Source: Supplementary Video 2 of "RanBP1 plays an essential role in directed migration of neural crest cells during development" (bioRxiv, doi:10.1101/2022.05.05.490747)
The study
The authors use a morpholino (MO) to lower RanBP1, a protein of the nucleocytoplasmic transport pathway, in Xenopus laevis embryos, and study cranial neural crest cells in the embryo and in culture.

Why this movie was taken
It is the cluster spreading assay, in which neural crest explants are dissected from embryos and filmed ex vivo. Left panel: Control-MO. Right panel: RanBP1-MO. The methods list membrane GFP and nuclear RFP as the labels; from their appearance, cyan is probably the membrane label and magenta the nuclear label, but the colour key is not stated. Very bright overlap looks white. The methods do not describe this assay separately; the paper's other explant assays use fibronectin-coated dishes, a 20x objective and 18 °C, so the same is likely here. One picture every 5 min, 54 frames (about 4.4 h), played at 7 frames per second. No clock or scale bar is visible in the frames supplied.

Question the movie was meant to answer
How do explanted neural crest clusters and their cells behave over time, and does RanBP1-MO treatment make any difference compared with Control-MO?

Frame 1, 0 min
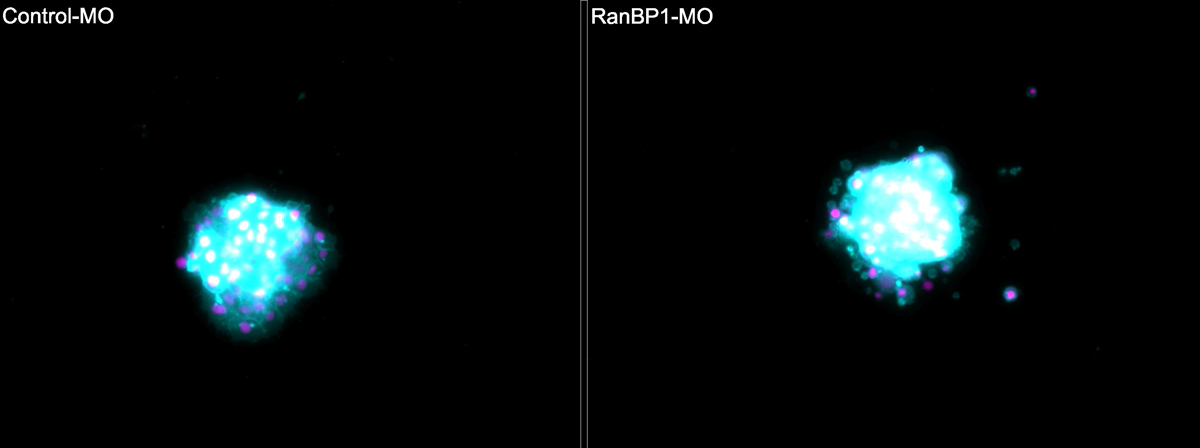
Cranial neural crest cells leave the dorsal neural tube border as a cohesive, mesenchymal-like group. In earlier work on Xenopus explants, cells plated on fibronectin attach through integrins, flatten and extend lamellipodia at the free edge. N-cadherin contacts and contact inhibition of locomotion suppress protrusions between neighbours and point them outward, so the cluster spreads and later disperses. RanBP1 helps dismantle Ran-GTP–export receptor complexes in the cytoplasm, releasing cargo and recycling receptors. Lowering it could therefore alter the supply of proteins needed for adhesion or polarity, and the assay asks whether spreading suffers as a result.

At the start both explants are still compact, multilayered clumps: the membrane signal, probably GFP, piles up to saturation and the nuclei overlap. The control has apparently begun to attach, because along one flank its cells form a thin, dimmer skirt with separate nuclei and faint membrane outlines, though weaker label inheritance could also dim them. The RanBP1-MO cluster is more domed, and rounded cells or fragments cling to its rim or lie loose nearby, perhaps shed during dissection. One starting frame cannot separate a knockdown effect from differences in plating time, explant size or handling.

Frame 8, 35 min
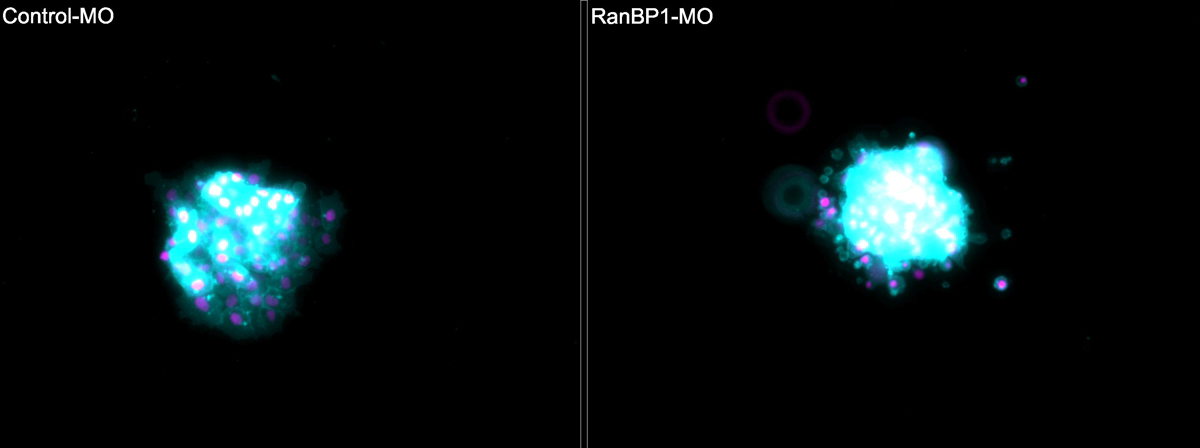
The control cluster is settling onto its substrate and turning from a mound into a thinner sheet, which supports reading its dim skirt as attached cells. From about 10 to 20 min its edge cells push broad, faint lamellae outward on several flanks, and by 35 min these extend past nuclei that were at the margin and the footprint has grown by about a third. Rac-driven actin assembly, pulling on integrin adhesions, probably powers this. Behind them the piled-up core loosens: strongly labelled cells move apart, and dimmer lanes open between them. The lanes hold faint membrane and nuclei, so weakly labelled neighbours probably fill them. The sheet remains continuous, so this is spreading, not dispersal.

The RanBP1-MO cluster stays domed and crowded and widens by only about a tenth, with rounded cells still at its rim. Its cells are not inert: fine spikes edge one flank from about 15 to 20 min, and a small lamella projects there by 30–35 min. The rings beside it are probably defocused cells or debris floating off. Weaker adhesion or protrusion would fit, but so would later attachment or a thicker explant.

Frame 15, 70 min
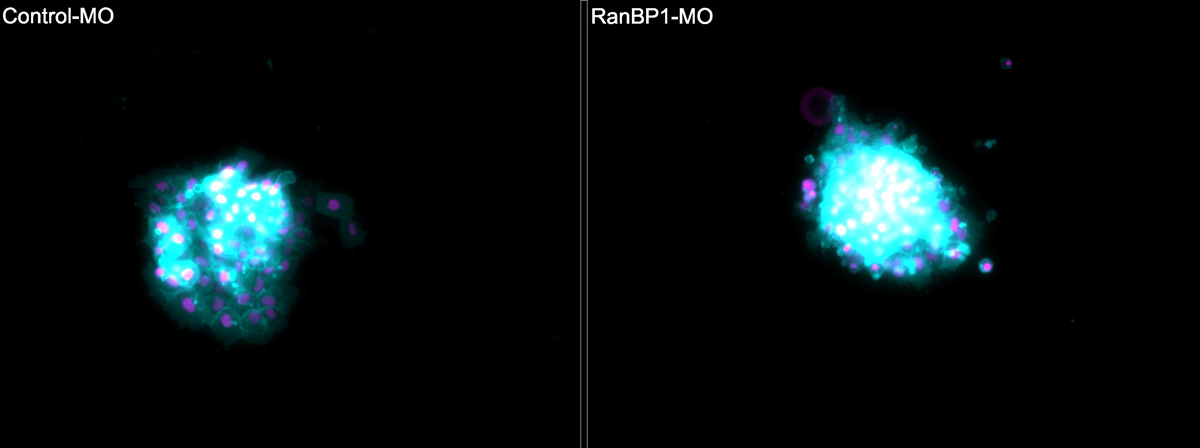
The RanBP1-MO cluster now spreads more clearly, so its cells can attach and protrude. From about 45 to 50 min, cells at one end send out a faint lamella that lengthens into a tapered point by 65 min. Nuclei appear behind it, and by 70 min a fringe of lamellae and nuclei has also grown along the opposite flank, where the first small lamella stood. Its footprint is about a third above its starting size, against about a half in the control. Meanwhile the lumpy mound smooths into a rounder dome, probably as cell-cell cohesion evens its surface. This favours late or slow spreading over a complete block, but a thicker explant could explain the delay, and the core is still piled up.

The control sheet keeps growing, though more slowly. Two edge cells move about two nuclear diameters outward between 45 and 70 min and by then sit beyond the margin, still touching each other and joined to the sheet through a very dim cell. Contact inhibition of locomotion probably biased their protrusions outward. They lead the sheet but have not left it. Cells also proliferate: near a thin corner a cell rounds up with a bar-like chromosome plate at 55 min and holds two small chromatin masses by 60 min.

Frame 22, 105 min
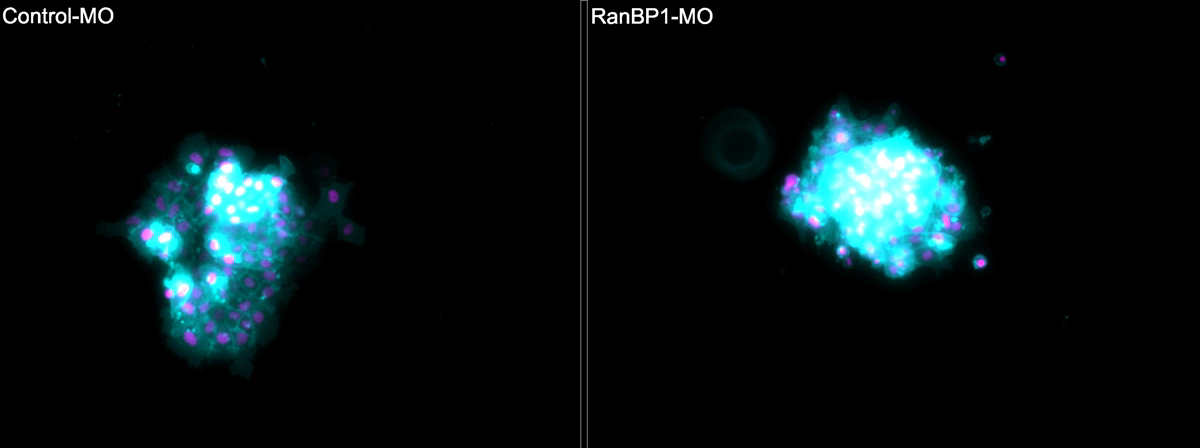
The RanBP1-MO cells keep protruding but gain little ground. The tapered extension seen earlier pulls back by 80 min, and the cells there regroup into a broad lobe by 90 min, so that outgrowth was not stable. Nuclei and thin lamellae now border most of the dome, including a new projection of cells on the flank that had stayed bare. Yet the piled-up, saturated core keeps its full starting area, whereas the control's has shrunk by about two-fifths, so few cells can have left the mound. Short-lived protrusions suggest weak adhesion or strong inward tension from cohesive neighbours. A thicker explant remains an alternative.

The control sheet enlarges by about a sixth and changes shape, without dispersing. It lengthens at one end, and on one flank strongly labelled cells move outward, sending out a pointed protrusion from about 90 min. Dim lanes widen between these cells and the core, as neighbours rearrange within a continuous sheet. A cell in the thin part divides, with a chromosome plate at 80 min and two chromatin masses by 85 min. The two outlying cells barely advance, and faint membrane still reaches them, so their escape is incomplete.

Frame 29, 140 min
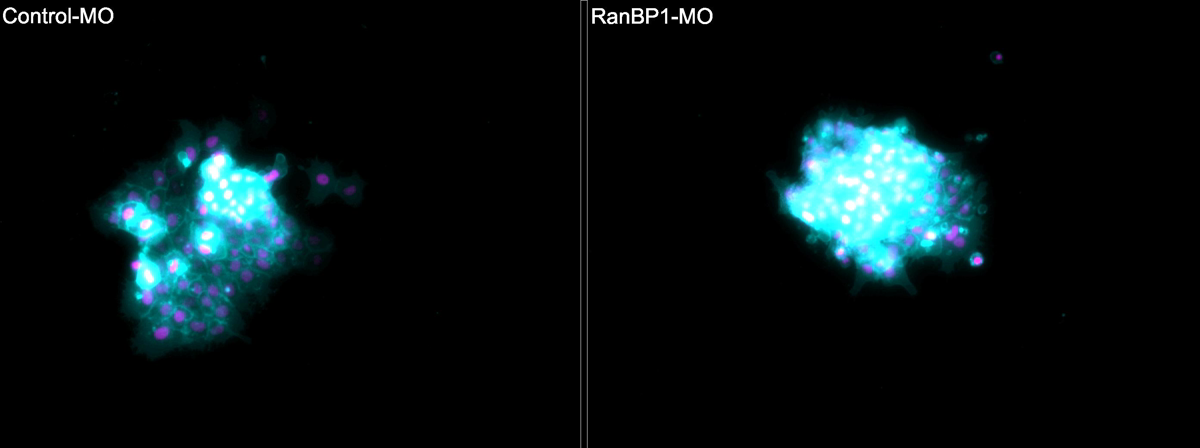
The control cluster begins real dispersal, but not smoothly. The two outlying cells are first drawn about two nuclear diameters back against the sheet at 115–125 min, then move out again, and by 130 min a dark gap separates them from it while they still touch each other. A very dim neighbour that had linked them to the sheet travels along the edge and also stands apart by 130 min. In earlier work on Xenopus crest, N-cadherin contacts make nearby matrix adhesions disassemble, and the tension built up across the contact pulls cells apart (PMC5988567), so contact itself may drive these separations. Most cells still move collectively: the far lobe swings sideways with its nuclei keeping their neighbours, and a faint lobe of nuclei pushes out on the opposite flank. The pointed protrusion peaks around 130 min, then gives way to a broader lamella, and a strongly labelled cell on that flank rounds up to divide, with a bar-like plate at 135 min.

The RanBP1-MO cells can form lamellae, with pointed ones appearing on two flanks around 130–140 min and a thin nucleated fringe widening on another. However, the projection that reached outward around 115 min folds back into the mass, and no cell visibly leaves. Cohesion or tension still seems to outweigh traction, although thickness could contribute.

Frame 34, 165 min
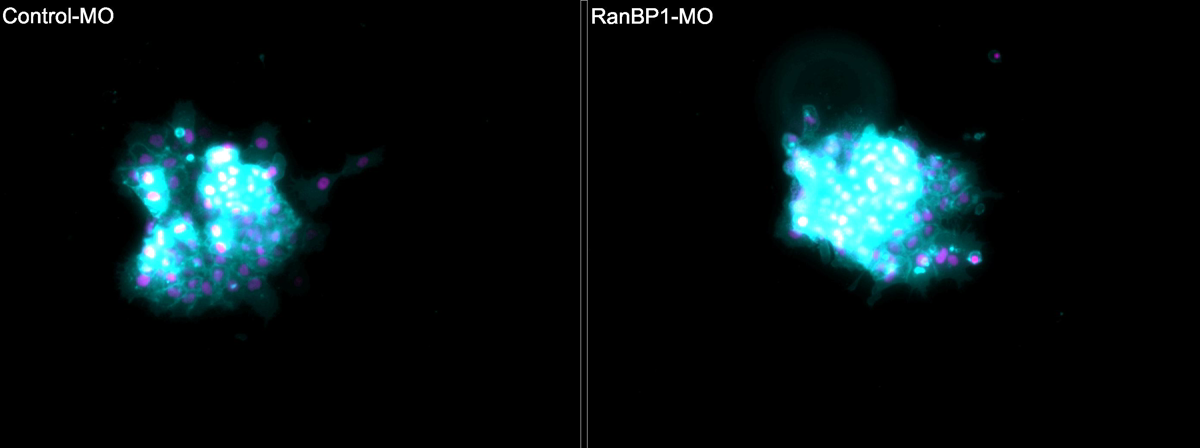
Contraction now outweighs spreading in the control sheet. Its far lobe draws back steadily from about 145 min, nuclei crowd together, and a faint patch stays beyond the retreating edge, possibly membrane still stuck to the substrate. Strongly labelled cells on the flank, including the two daughters of the cell that divides by 145 min, are pulled inward and regroup with others. Actomyosin tension passed through cell-cell contacts probably overcame adhesion there, so retraction is not unique to the knockdown. Individual cells remain motile: one crawls about five nuclear widths around the core's margin, and the leading escaped cell stretches outward while its partner barely moves and extends a lamella back toward the sheet. Escape is also reversible, because the very dim cell that stood apart rejoins the margin by 160–165 min.

The RanBP1-MO cluster keeps its dome and reshapes. Pointed lamellae from 140 min shorten or vanish. From 160 min the nucleated fringe splits: one part reaches toward the rounded cell nearby, another draws together as a side patch, and a notch spanned by faint lamella opens between them. The haze that swells into a ring from 155 min probably marks a cell or fragment floating off the rim, which would be detachment, not migration.

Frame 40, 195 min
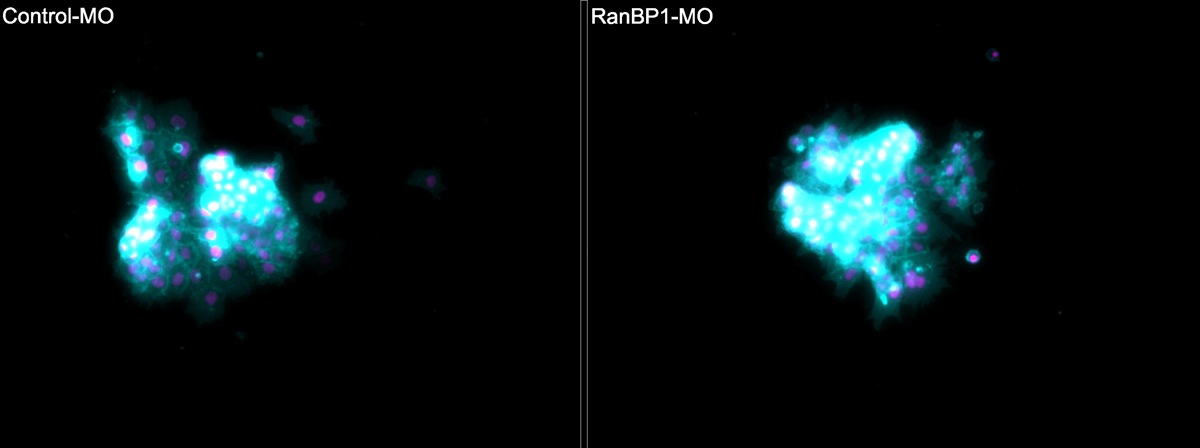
Control cells now disperse one by one. The escaped pair breaks contact by 170 min, and the leader crawls about seven nuclear diameters farther away by 195 min while its partner lingers near the sheet, turning and changing shape. The edge cell that had crawled around the core also pulls out between 175 and 180 min, but thin threads still tie it to the lingering partner and the sheet until about 190–195 min. Contact inhibition of locomotion probably helps drive these separations: on losing contact, the leader keeps heading away from its former neighbours. The remaining sheet stays cohesive. Its strongly labelled cells gather at one margin, while two others shift outward in a file.

The RanBP1-MO dome starts to open. From about 185 min a dimmer cleft with visible nuclei divides its core, and the saturated, piled-up area begins to shrink, suggesting that cells are rearranging and thinning, so slow spreading fits better than a fixed block. The notch beside the side patch partly fills with cells by 185 min, then the patch draws away again, still as a group joined to the mass. The fringe that had neared the rounded cell withdraws, leaving that cell stationary, while new lamellae extend at the adjacent end. No cell visibly migrates away alone.

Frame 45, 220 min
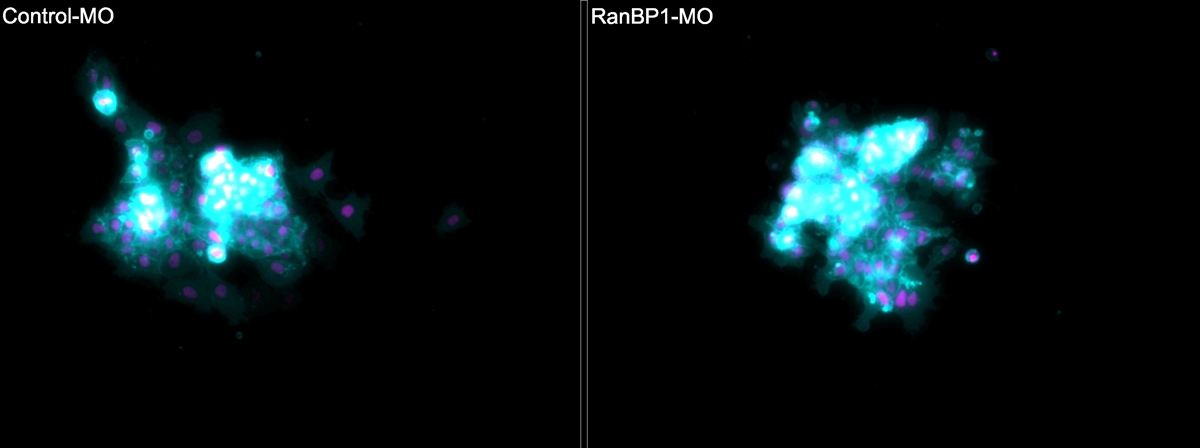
The RanBP1-MO cluster now flattens clearly, which strengthens the case for delayed spreading over a complete block. The cleft partly closes at 200 min, then the piled-up core breaks into several mounds by 205–210 min. Its lower part becomes a thin sheet in which many nuclei and membrane outlines can be separated. By 220 min its footprint, at nearly twice the starting area, has caught up with the control's relative growth. Cells have probably moved down onto the substrate, where integrin traction pulls the mounds apart. Lamellae extend around this fan, and by 220 min notches deepen beside it. The side patch stays partly set apart as a group, and still no cell visibly crawls free.

In the control, cells on one flank stretch outward as a stream: a strongly labelled cell advances behind dim cells at the tip, leaving a narrow neck to the sheet. It rounds up by about 215 min and shows a bar-like nuclear signal at 220 min, so it is probably entering mitosis. The strongly labelled cell behind it in the file has already done so, rounding at 200 min and becoming two cells by 210 min. The far margin thins and broadens. The escaped leader slows and turns sideways from about 205 min, while the other two free cells approach each other. Without neighbours, cells probably lose persistent outward direction.

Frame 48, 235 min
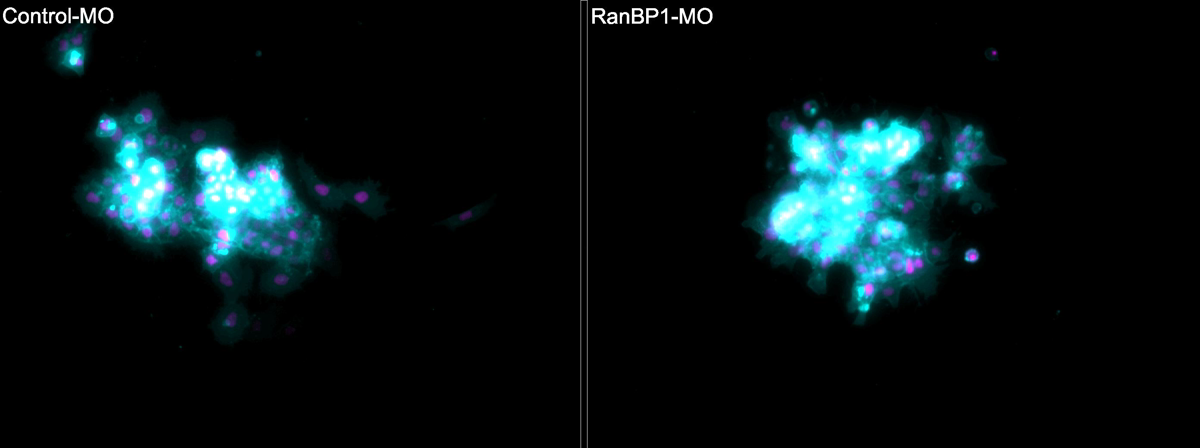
Cell division and migration together break the control stream. Its rounded, strongly labelled cell becomes two touching rounded cells by 225 min, and by 230 min the stream has parted between these sisters. One daughter is flattening and moving off with the dim leaders; the other stays rounded beside a dim trailing cell and is drawn back to the sheet's corner by 235 min, across a wide gap. Poorly attached mitotic daughters probably made a weak point while the leaders pulled. A rounded cell below the core also divides by 230 min, and a cell inside the far lobe has a bar-like plate at 230 min and two chromatin masses at 235 min, so cells proliferate while dispersing. Dim cells extend from the lower margin, the two nearer free cells meet, and the lone leader, now barely advancing, elongates into a spindle.

In the RanBP1-MO cluster, the mounds regroup and one rounds up, while the fan narrows to a point. Spiky lamellae persist and the side patch separates further as a group, yet no individual cell visibly crawls away, so cohesion or tension probably still limits spreading.

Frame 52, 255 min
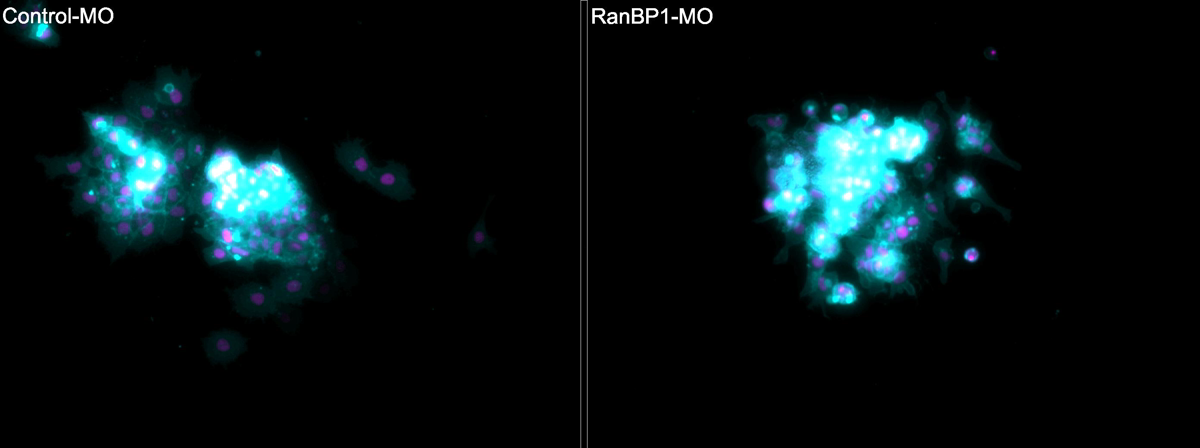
The RanBP1-MO cluster now fragments and releases individual cells, so the knockdown appears to delay dispersal here, not block it. A gap opens inside the core at 240 min and widens by 250 min, leaving rounded mounds partly separated along one flank, and by 255 min a second cleft divides the core from the fan. A dim cell at the fan's edge stands alone by 245 min, partly because the fan's margin withdraws from it; it shifts about one nuclear diameter and stays spread beside the stationary rounded cell. By 255 min the side patch has also split, with a strongly labelled cell and perhaps a dim companion standing apart on their own lamella. Yet between 250 and 255 min much of the fan contracts into compact clumps, so contraction seems to tear the sheet as much as traction pulls cells away. Rounded cells emerging at the rim could be poorly attached, dying or mitotic.

The control divides collectively: its two lobes draw apart across a widening, dimmer gap, while nuclei in the far lobe spread out. A dim cell beside that gap rounds with a chromosome plate at 245 min and has separated its chromosomes by 250 min. Dim cells peel from the lower margin, one isolated by 245 min. The reunited pair moves away together, so contact does not immediately repel them, and the detached stream group migrates out of view.

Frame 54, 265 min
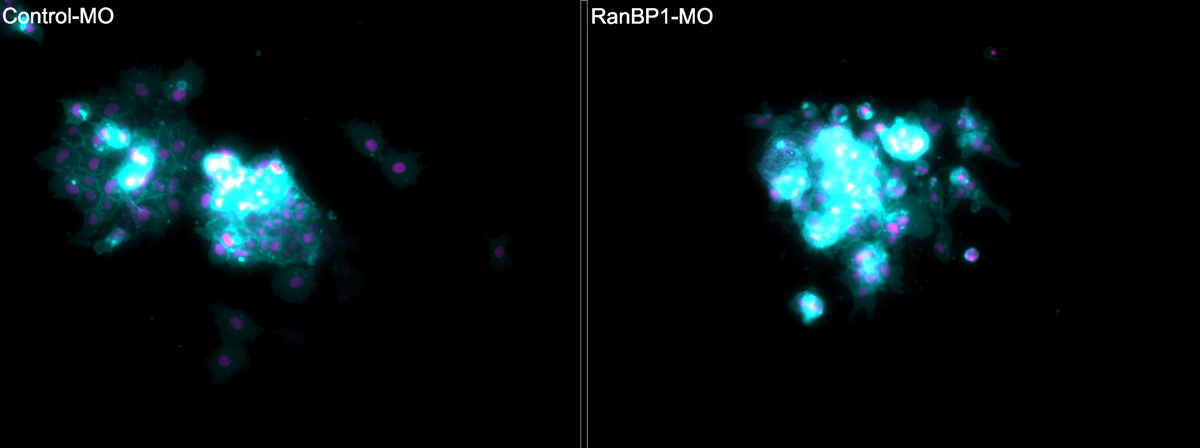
The RanBP1-MO cluster breaks up mainly into compact groups. A strongly labelled clump at the fan's tip hangs on a thin strand at 260 min and stands alone by 265 min, while a larger mound separates from the core and rounds up. The core's tail also contracts into a lobe, so tension and cohesion within groups probably outlast the links between them. Spiky lamellae persist around the remaining fan clump. A pale, granular swelling enlarges on one flank, perhaps dying cells or a blister.

The control's far lobe flattens into a broad monolayer, its nuclei spacing out as its bright mound breaks up. A dim cell leaves the lower margin and meets the isolated cell ahead, while the leader crawls farther away and the reunited pair stretches apart.

By the end, knockdown cells can attach, protrude and detach, but spread later and less evenly. With one explant each, reduced adhesion or traction remains a guess, and initial thickness an alternative.

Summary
Explanted cranial neural crest cells spread when integrin-based traction at their free edges outpulls the contacts and actomyosin tension holding them together. In earlier work, N-cadherin contacts also promote dispersal: they trigger contact inhibition, and blocking N-cadherin stops explants dispersing (PMC5988567). Neither molecules nor forces were imaged here. The control cells had apparently begun attaching at 0 min, extended broad lamellae by 35 min, and thinned into a continuous sheet by 105 min. Their spreading was not steady: one lobe retracted by 165 min. A pair of cells, drawn back once, separated from the sheet around 130 min and split by 170 min; an edge cell left from 175–180 min and a stream containing a dividing cell broke away by 230 min. By 265 min the cluster had divided into two lobes, one a flat monolayer. The RanBP1-MO cells stayed piled in a dome, made small protrusions by 30–35 min and longer ones from 45–50 min, and repeatedly withdrew lamellae through 165 min. The dome opened from about 185 min and flattened at 205–220 min. From 240 min it broke mainly into compact clumps, with a few individual cells.

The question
The movie answers partly. Control cells attach, flatten, and disperse as single cells and groups, whereas the RanBP1-MO cells spread more slowly, remain crowded, and release individuals only around 245–255 min. The contrast is clearest at 105–120 min, when the control footprint is about 1.8 times its starting area and the RanBP1-MO one about 1.45 times, with its saturated core undiminished. The gap then closes, partly because the control retracts, and relative footprints match by about 225 min; what still differs is how cells leave, as flat migrating cells and sheets or as rounded clumps. Spreading is therefore delayed and dispersal altered, not abolished. The RanBP1-MO explant looked more domed from 0 min, and there is only one per condition, so thickness, plating time or handling could contribute. The cause, whether adhesion, traction, contact inhibition or cohesion, remains unresolved.

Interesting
First, RanBP1-MO cells fragment into rounded clumps (240–265 min), whereas one control lobe flattens. Cohesion within groups may outlast their substrate adhesion, or cells may fail to repel one another. I am moderately sure of the pattern, less of the cause. Staining for N-cadherin and paxillin, traction microscopy, collision assays, and RanBP1 rescue across many size-matched explants would test it.

Second, control cells divide throughout, with at least eight likely divisions between 55 and 250 min; the piled-up knockdown cluster cannot be scored the same way. In the stream, the break runs between two fresh sisters (225–230 min), so division might weaken the link. Yet cells dividing inside the sheet at 80–85, 140–145 and 205–210 min caused no break, so it would not be enough by itself. Tracking many divisions, or blocking mitosis, would show whether breaks follow rounding more often than chance.

Third, rounded cells at the RanBP1-MO rim become more prominent from about 225 min and a pale, granular swelling enlarges at 250–265 min, which could reflect death, poor attachment, mitosis or a blister. My confidence is low. A live caspase reporter and phospho-histone H3 staining, with a p53 morpholino to check for MO toxicity, would separate these.

